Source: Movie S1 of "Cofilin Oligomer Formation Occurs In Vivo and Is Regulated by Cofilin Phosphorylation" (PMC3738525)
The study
The authors ask whether the actin-regulating protein cofilin associates with itself in intact cells, and whether phosphorylation of cofilin at Ser-3, through the Rho-kinase/LIM-kinase pathway, affects this. They use chemical cross-linking, immunoblotting and imaging of tagged cofilin in human cells.

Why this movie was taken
It follows tagged cofilin in living human umbilical vein endothelial cells (HUVEC) exposed to thrombin (1 U/ml), a stimulus that acts on cofilin phosphorylation. Cells were transfected with cofilin-DsRed2; red shows where the tagged cofilin is. DsRed2 itself exists as a dimer in cells. Single panel, widefield fluorescence (Nikon TE2000E-PFS), 63x, 37°C. The caption gives one picture every 30 s for 30 min, but the printed clock (apparently h:min:s) runs from about 1 s to about 13 min 29 s, so the true interval is uncertain. The exact moment of thrombin addition is not marked. No scale bar is given.

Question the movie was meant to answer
Does the distribution of cofilin-DsRed2 in the cell change over time with thrombin, and if so how, where and when?

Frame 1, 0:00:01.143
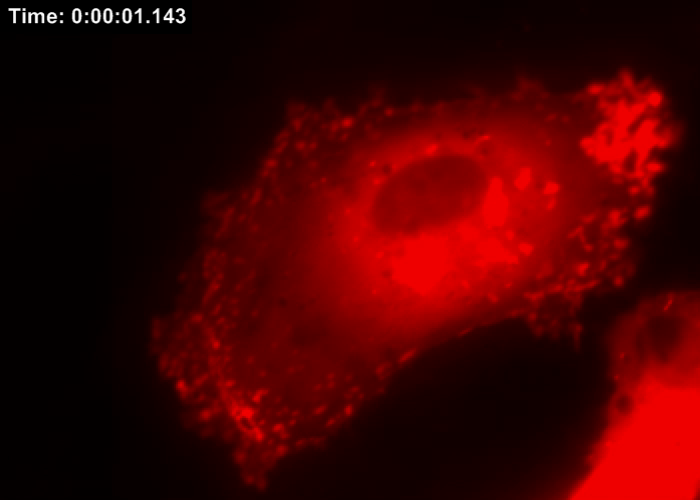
This endothelial cell normally keeps its actin network turning over with the help of cofilin, which binds ageing filaments, severs them and speeds their disassembly. LIM-kinase blocks actin binding by phosphorylating cofilin at Ser-3, and phosphatases such as slingshot restore it. In endothelium generally, thrombin activates PAR1 and RhoA, and Rho-kinase then drives both LIM-kinase and myosin contraction. The experiment asks whether that signal relocates cofilin; the reporter shows location only, not phosphorylation or self-association.

At this first time point the cell is still broadly spread, with no obvious contraction, though whether thrombin is already present is unknown. Cofilin-DsRed2 occupies three pools: a diffuse cytoplasmic one, strongest around the nucleus, where the cell is probably thickest; large perinuclear clumps; and many small puncta along the margin, merging into a dense meshwork at one corner. The marginal puncta may mark sites of rapid actin turnover, such as ruffles, but without an actin label that is a guess. The clumps could be cofilin assemblies, vesicles or lysosomes, or aggregates favoured by dimeric DsRed2 and overexpression. The nucleus holds less cofilin, perhaps because the bulky tagged dimer enters poorly. The neighbouring cell probably expresses far more, and its saturated signal, like that of the brightest clumps, hides any further accumulation.

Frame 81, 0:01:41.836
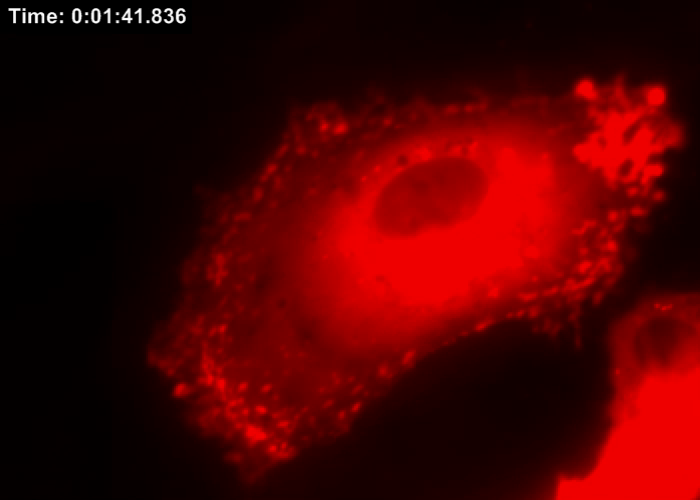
The cell keeps its cofilin in the same pools and roughly its original footprint, while its edge and some perinuclear clumps move a little. Cofilin-DsRed2 around the nucleus looks as if it builds up, and the clumps vanish into a saturated zone at 1:42. However, the last step raises the far cytoplasm, the corner, the central cytoplasm and the unsaturated part of the neighbour by the same 10–12%, after a smaller shared rise at 0:26. A change in illumination, exposure or focus explains that better than cofilin gathering centrally, so neither myosin contraction nor release of cofilin from actin is needed.

The clumps beside the nucleus do crowd together during the first minute; whether they then fused is hidden by saturation. The marginal puncta persist and shift only slightly, so wholesale transfer from the edge is not evident. At the dense corner, cofilin gathers into two rounded knobs, possibly swollen ruffles or small blebs, and the meshwork creeps slightly toward the cell centre, as actin-rich edge structures often do.

The nucleus brightens with everything else and remains comparatively poor in cofilin, so nuclear import is not shown.

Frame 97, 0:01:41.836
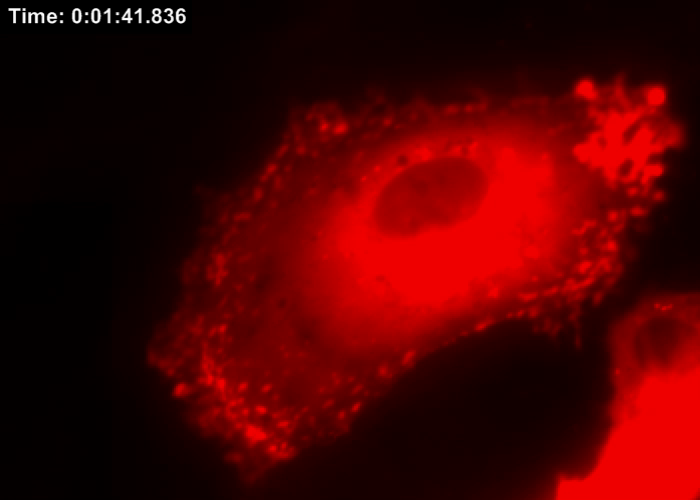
The cell shows no new response here because no biological time has passed: the clock is still at 1:41.836, and the movie is holding the same exposure. Cofilin-DsRed2 keeps the same saturated perinuclear zone, cofilin-poor nucleus, marginal puncta and two knobs at the dense corner. This repeat therefore cannot be read as a stable plateau or as a pause in thrombin signalling, and it says nothing about contraction or release of cofilin from actin. The faint differences in the thin peripheral cytoplasm come from video encoding, so only later changes larger than these should count as cofilin moving. The next new exposure will have to show whether the shared brightness rise persists and whether the marginal puncta start to lose cofilin.

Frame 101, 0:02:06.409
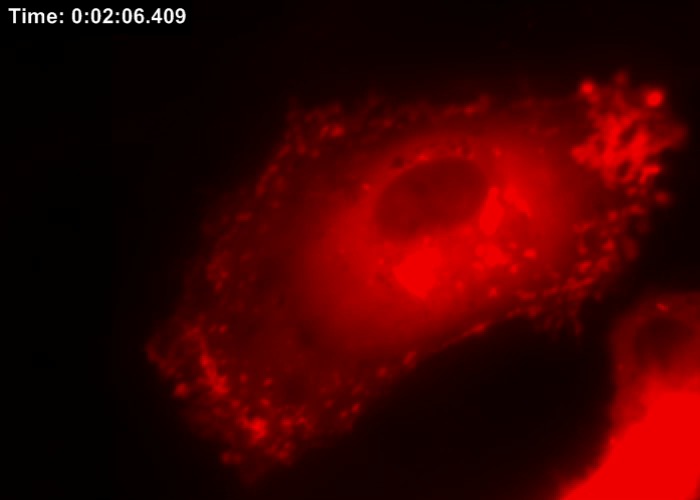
The cell keeps its cofilin in the same compartments over these 25 s, and its footprint is unchanged, so neither strong contraction nor a directed transfer of cofilin is evident. Cofilin-DsRed2 signal falls by nearly a quarter almost everywhere at once, in the perinuclear cytoplasm, the nucleus, the outer cytoplasm, the corner and the dimmer part of the neighbouring cell. Such a shared drop is better explained by a change in illumination, exposure or focus than by cofilin loss.

With less saturation, separate clumps are visible again beside and below the nucleus, so they had been hidden rather than dissolved. This supports reading the brightening at 1:42 as a display or illumination change, not as cell thickening.

The corner keeps its meshwork and both knobs, while marginal puncta rearrange slightly, consistent with ongoing edge dynamics. A thrombin response therefore remains undemonstrated; a convincing one would change the ratio between pools.

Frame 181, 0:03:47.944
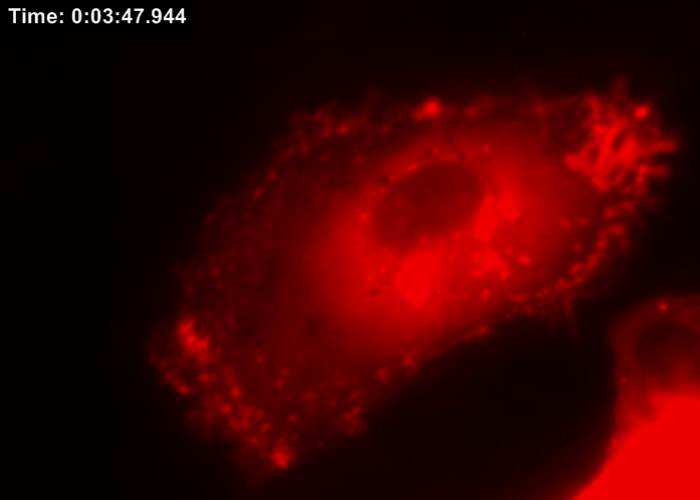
The cell is reorganising its cofilin along the edge within tens of seconds, while the perinuclear clumps, the diffuse pool and the cofilin-poor nucleus change little in brightness. At the end away from the dense corner, cofilin-DsRed2 puncta join into a line by 2:33, which breaks up into finer strands and dots, leaving two bright foci by 3:48. A new focus builds up along the margin above the nucleus. At the dense corner, one knob is gone by about 2:58, the other shrinks, and the meshwork becomes more ridged.

These local gains and losses are not a shared brightness shift. They probably reflect ruffles or folds forming and collapsing as actin turns over, with cofilin exchanging on and off filaments, though membrane folding alone could brighten them.

The corner meshwork and the band of puncta below it also travel steadily toward the cell centre, and the margin above the corner begins to withdraw. The nucleus shifts slightly toward the opposite margin, which edges forward into the gap beside the neighbour. Retrograde flow of edge actin or slow cell translocation could do this. Without a pre-thrombin baseline, neither can be tied to Rho-driven contraction.

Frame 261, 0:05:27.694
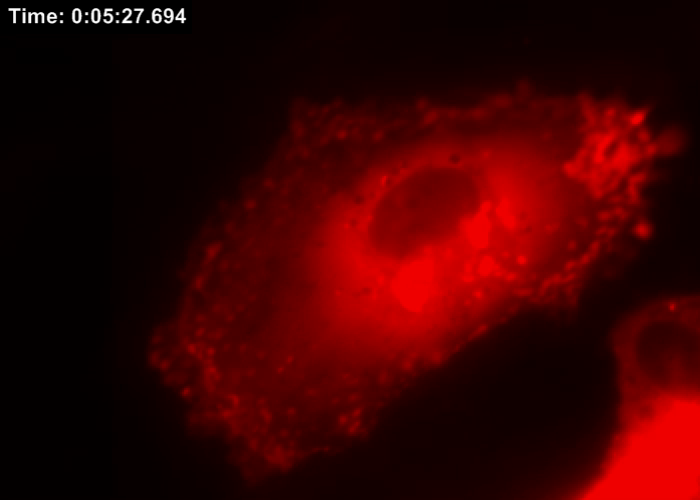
The cell keeps remodelling its margin, and the strongest edge accumulations of cofilin turn out to be short-lived. The focus above the nucleus fades within about 25 s. The two foci at the far end break into finer puncta, leaving cofilin-DsRed2 more evenly spread there by 5:28. Near the dense corner, a rounded, faint protrusion appears by 4:37, perhaps a small bleb, and a compact new focus is clear just below it by 5:28. The corner's spiky outline becomes blunter, and the thin projections on the side facing the neighbour shorten. This probably reflects ruffles and folds collapsing while others form, with cofilin exchanging as actin turns over.

The perinuclear pool surges at 4:37 and falls back, but the far cytoplasm and corner rise and fall with it by a similar 6–9%, so cofilin lost from the edge was not delivered centrally.

The corner meshwork moves inward by nearly another tenth of the nucleus's length, and the margin above it withdraws, while the margin facing the gap beside the neighbour advances and the nucleus follows that way. The cell therefore appears to shift slowly rather than contract from all sides; strong contraction is still absent.

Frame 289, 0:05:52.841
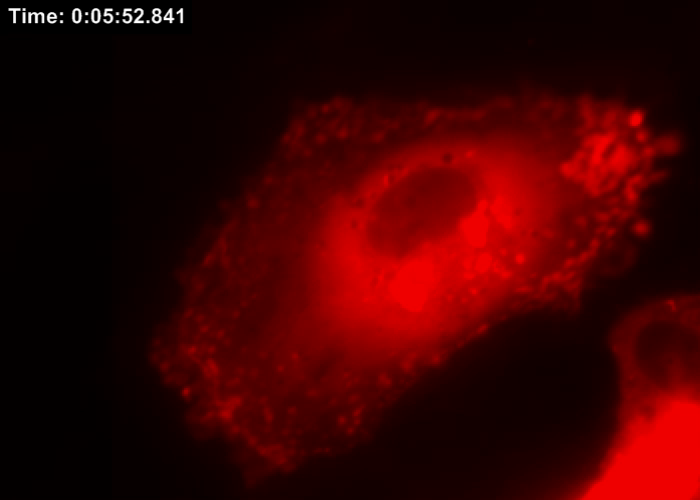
The cell's edge activity is now concentrated around the dense corner, where rounded protrusions form. Over this single 25 s step, the tip focus of cofilin-DsRed2 rounds into a compact knob and the faint protrusion beside it becomes sharper and brighter. The meshwork edge breaks into more separate beads and short projections. Just below the persisting focus, a faint, ring-like bulge becomes visible outside the punctate band. It resembles a bleb, in which cytoplasm pushes membrane off the cortex. In other cells, Rho-kinase-driven myosin tension favours blebbing, so this fits a thrombin effect, but the missing baseline and membrane label leave it tentative.

Elsewhere, the marginal line on the nucleus's far side from the corner breaks into fainter, finer strands, and a small bump on the upper margin fades, continuing the edge turnover. The perinuclear glow rises modestly, within its earlier swings, so directed transfer of cofilin inward is not shown. The overall footprint holds, arguing against strong whole-cell contraction so far.

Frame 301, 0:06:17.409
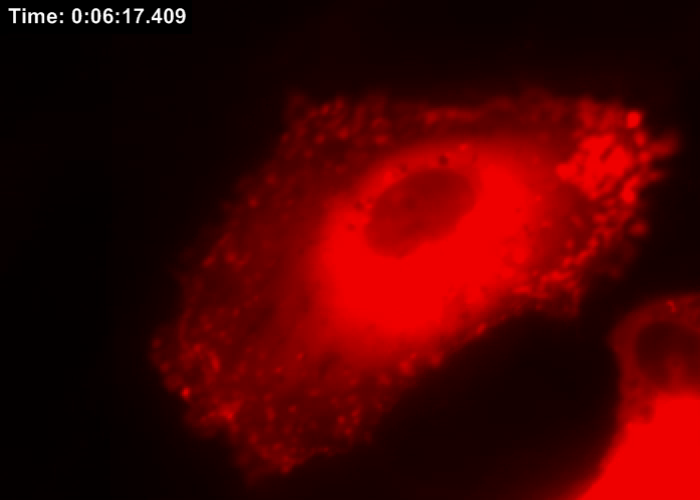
The cell keeps its cofilin in the same pools while its edge structures go on turning over. Cofilin-DsRed2 signal rises sharply around the nucleus and swallows the clumps in saturation, but the nucleus, dense corner and neighbour's saturated zone also brighten. As with the earlier swings, a shared change in illumination, exposure or focus explains this better than 25 s of inward cofilin transport, although saturation could hide a small real gain.

The more informative changes run against that rise. The compact focus below the dense corner dims, the ring-like bulge beneath it loses its clear outline, and the rounded protrusion beside the tip becomes narrower and more pointed. Meanwhile, a bright focus forms just inside that margin. This probably reflects small blebs or ruffles collapsing and others forming as cortical actin reassembles, with local cofilin exchange. The overall footprint holds, so neither strong contraction nor a lasting thrombin-driven redistribution is shown.

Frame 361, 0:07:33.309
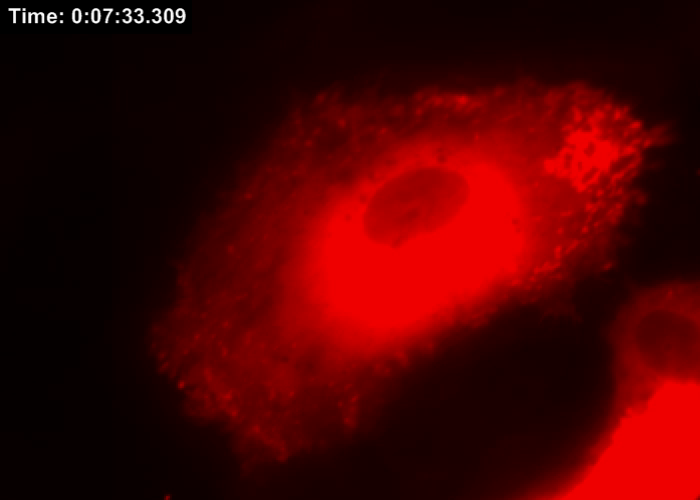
The cell goes on remodelling its edge until 7:08, then its cofilin pattern changes everywhere at once, during what looks like a disturbance of the preparation. In the first 50 s, cofilin-DsRed2 gathers into a compact focus on the margin above the nucleus, where an earlier one had faded. This suggests that ruffles or folds recur there, while the dense corner keeps its knob and beads and its meshwork still creeps inward.

At 7:08 both cells jump slightly together and the cell-free background brightens, although the puncta are still sharp. At 7:33 the cells jump again, the neighbour blurs, and knobs and beads give way to finer dots and streaks around the whole margin. A focus shift explains this sudden part better than cofilin assemblies breaking up; the streaks may lie nearer the cell's underside, perhaps around basal actin or adhesions. Adding a reagent such as thrombin would be one way to cause the disturbance, but nothing marks it, so this is a guess.

The perinuclear pool stays saturated and the cell remains spread, so neither inward cofilin transfer nor strong contraction is shown.

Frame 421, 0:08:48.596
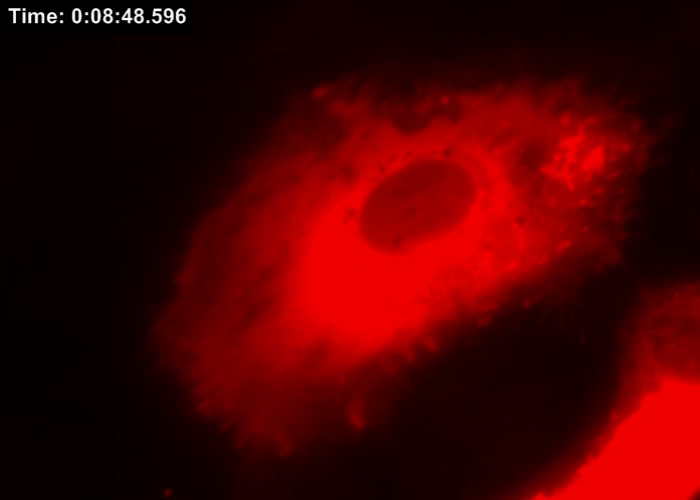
The cell now appears to enter a more coordinated response, with cofilin shifting from discrete peripheral structures toward a diffuse cytoplasmic pool. Most marginal cofilin-DsRed2 puncta have faded by 7:58, and the dense corner's meshwork then shrinks progressively through 8:48. The cytoplasm away from the corner brightens by roughly 10–20%, but the dim part of the neighbour brightens similarly, so some of this may be focus. Corner-side cytoplasm brightens only briefly, then dims after 7:58. The perinuclear pool loses saturation toward the corner and gains it on the opposite side.

The margins of this cell and its neighbour withdraw from each other from about 7:58, and fine threads, probably retraction fibres, span the vacated strip. The margin above the nucleus becomes notched and the far cytoplasm streaky. These changes fit actomyosin tension: thrombin raises peripheral myosin phosphorylation within 3 min in other endothelium [PMC10717653]. The dark streaks could be stress fibres that exclude cofilin, or folds.

LIM-kinase phosphorylation could free cofilin from actin, but a changed focal plane would also blur puncta and enlarge the nuclear outline, as seen here. Because changes continue stepwise after 7:58, focus alone looks incomplete. Contraction is partial at most.

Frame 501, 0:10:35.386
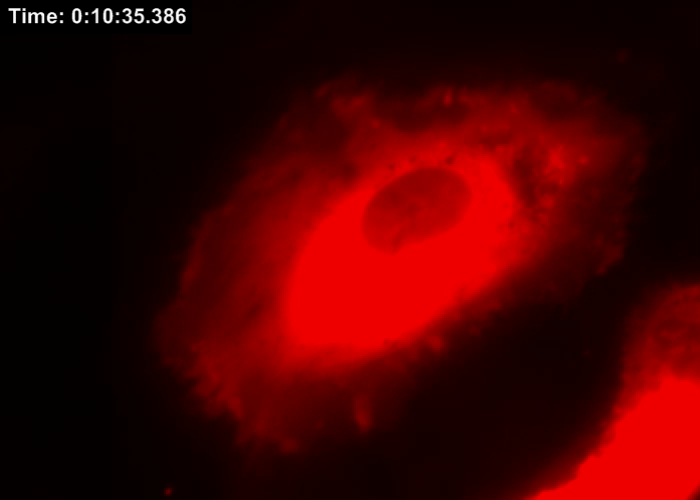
The cell now appears to gather cytoplasm, and cofilin with it, into the cell body. The cofilin-DsRed2-saturated zone grows by about 40%, on every side of the nucleus and most on the side away from the corner, and levels off by 10:10. Meanwhile the corner-side cytoplasm loses about a quarter to two-fifths of its signal and the meshwork shrinks to a few faint beads. These opposite changes cannot be a simple brightness shift, and marginal structures stay distinct at the far end, so defocus alone is unlikely. The far-end cytoplasm keeps its earlier brightness, so depletion is strongest on the corner side, not uniform.

Rho-driven actomyosin contraction, known from thrombin-treated endothelium, probably thickens the centre and thins the corner side, carrying soluble cofilin passively. The smoother, rounder central mass, the widening notch above the nucleus and an inward-drawn corner margin fit this; most of the remaining outer margin stays in place, perhaps held by adhesions. The threads toward the neighbour break into dots and fade. The nuclear outline becomes smaller, perhaps because cytoplasm overlies it. Cofilin release from disassembling corner actin could contribute, but without a volume marker, selective cofilin relocation remains unproven.

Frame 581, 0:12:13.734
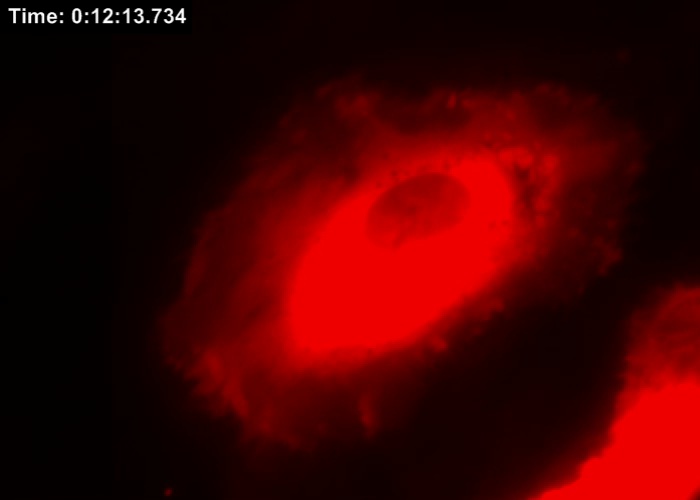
The cell appears to hold a partly contracted state, with the rapid inward gathering now slowed. The saturated cofilin-DsRed2 mass grows little overall but gains a crisper outline, and the nucleus's visible outline shrinks steadily, by about a sixth in area. Thickening cytoplasm creeping over the nucleus explains this as well as nuclear compression; loss of nuclear cofilin is not shown.

The clearest change is beside the nucleus toward the former dense corner, where cytoplasm becomes progressively knobbly, with rounded cofilin-rich bodies between dark gaps. Small round spots excluding cofilin also multiply along the upper edge of the central mass. The bodies may be blebs or folds of a cortex under Rho-kinase-driven tension, and the spots vesicles or vacuoles; stress from overexpression could contribute.

The outer cytoplasm thins further, mainly toward the corner and along the upper side, and the far-end margin retreats a little but stays attached. This supports passive crowding of soluble cofilin by contraction, without showing phosphorylation or selective relocation.

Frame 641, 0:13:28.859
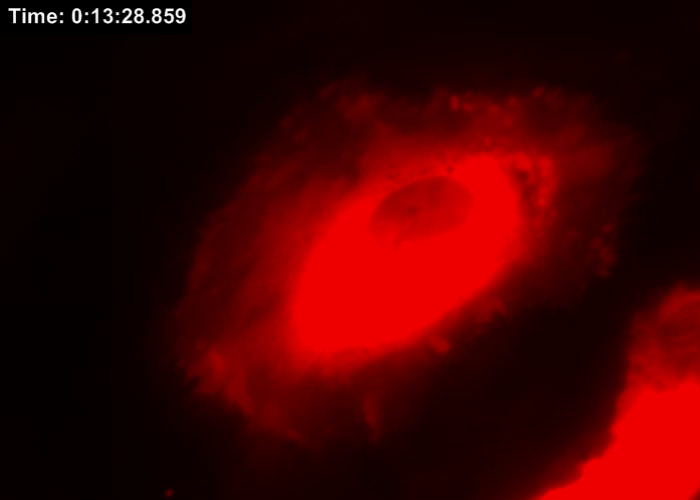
The cell continues its slow contraction, now seen more at its margins than in the central pool. The far-end margin, the former dense corner and, slightly, the beaded edge facing the neighbour draw inward while the neighbour's facing margin stays nearly in place, so stage drift does not explain it. Retraction from opposite sides fits actomyosin tension gradually overcoming adhesion, as known for thrombin-treated endothelium, although most of the cell remains spread.

The saturated cofilin-DsRed2 mass barely grows, and the nucleus's visible outline narrows a little more, probably as thickened cytoplasm covers it. The rounded bodies beside the nucleus and small cofilin-excluding spots persist, suggesting a lasting change in cell shape.

By the movie's end, cofilin has moved from a patterned margin toward a crowded cell body, mainly after about 7:30, although the corner meshwork was already creeping inward before that. Passive crowding by contraction probably accounts for much of this; release from peripheral actin after Ser-3 phosphorylation could contribute. Without an untreated control, volume marker or phosphorylation readout, neither thrombin's role nor selective relocation is proven.

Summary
Endothelial cells remodel actin partly through cofilin, which severs ageing filaments; Ser-3 phosphorylation by LIM-kinase blocks its actin binding. In other endothelium, thrombin activates RhoA and Rho-kinase, driving both LIM-kinase and myosin contraction. Here, until about 7:08, the cell stayed spread and kept cofilin-DsRed2 in marginal puncta, a dense corner meshwork, perinuclear clumps and a diffuse pool. Knobs and foci formed and vanished within tens of seconds, probably as ruffles or small blebs turned over; the perinuclear surges at 1:42, 4:37 and 6:17 were mostly shared brightness changes. Meanwhile the corner meshwork crept inward by about a third of the nucleus's length, the margin above it withdrew, and the nucleus and the gap-facing margin moved the other way. At 7:08–7:33 both cells jumped, background rose and focus probably changed. By 8:48 most puncta had faded, the corner meshwork had shrunk and both cells had withdrawn from each other. From 8:48 to 10:10 signal gathered around the nucleus while the corner side dimmed. By 13:29 a saturated central mass remained, with slight further retraction. Partial actomyosin contraction probably explains much of this; release of cofilin from peripheral actin may contribute.

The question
The movie answers partly. Cofilin-DsRed2 distribution does change: the punctate margin and corner meshwork seen at 0:01, 2:06 and 5:53 give way to a more diffuse pattern by 8:48, and to a central mass with a dim corner side by 13:29. The main change starts around 7:33, and central gathering is clearest from 8:48 to 10:10, when the saturated area grows by about 40%. How is less certain: contraction could crowd soluble cofilin passively, phosphorylation could free it from actin, and focus probably shifted at 7:33. The jump at 7:08–7:33 may be reagent addition, which would make the earlier minutes a baseline, but this is a guess. Saturation prevents measuring the central gain. With one principal cell, no marked thrombin addition and no untreated control, attribution to thrombin is unproven. Self-association and phosphorylation are not reported.

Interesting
1. The corner meshwork flows inward from the start, then shrinks from 7:33 and is nearly gone by 10:35. It may be a ruffle-rich, fast-turnover actin zone that first moves by retrograde flow or cell translocation and then collapses. The movement and loss are fairly certain, their causes are not. Test with a live actin marker, confocal stacks, a Rho-kinase inhibitor and S3A or S3E cofilin.

2. This cell and its neighbour withdraw from each other from about 7:58, leaving fine threads that fade by 10:35. Simultaneous withdrawal suggests a shared stimulus just before, as thrombin would give. I have moderate confidence in the widening gap, because focus blurs the neighbour, and low confidence in the cause. Test with a marked addition time, a vehicle control, a membrane marker and blebbistatin.

3. Small cofilin-excluding spots multiply beside the nucleus, and rounded cofilin-rich bodies appear nearby by 12:13, persisting to the end. The spots may be vesicles or vacuoles and the bodies folds or blebs, from tension or expression stress. Their presence is fairly sure, their identity a guess. Test with membrane, endosome and lysosome markers, low expression and a monomeric tag.

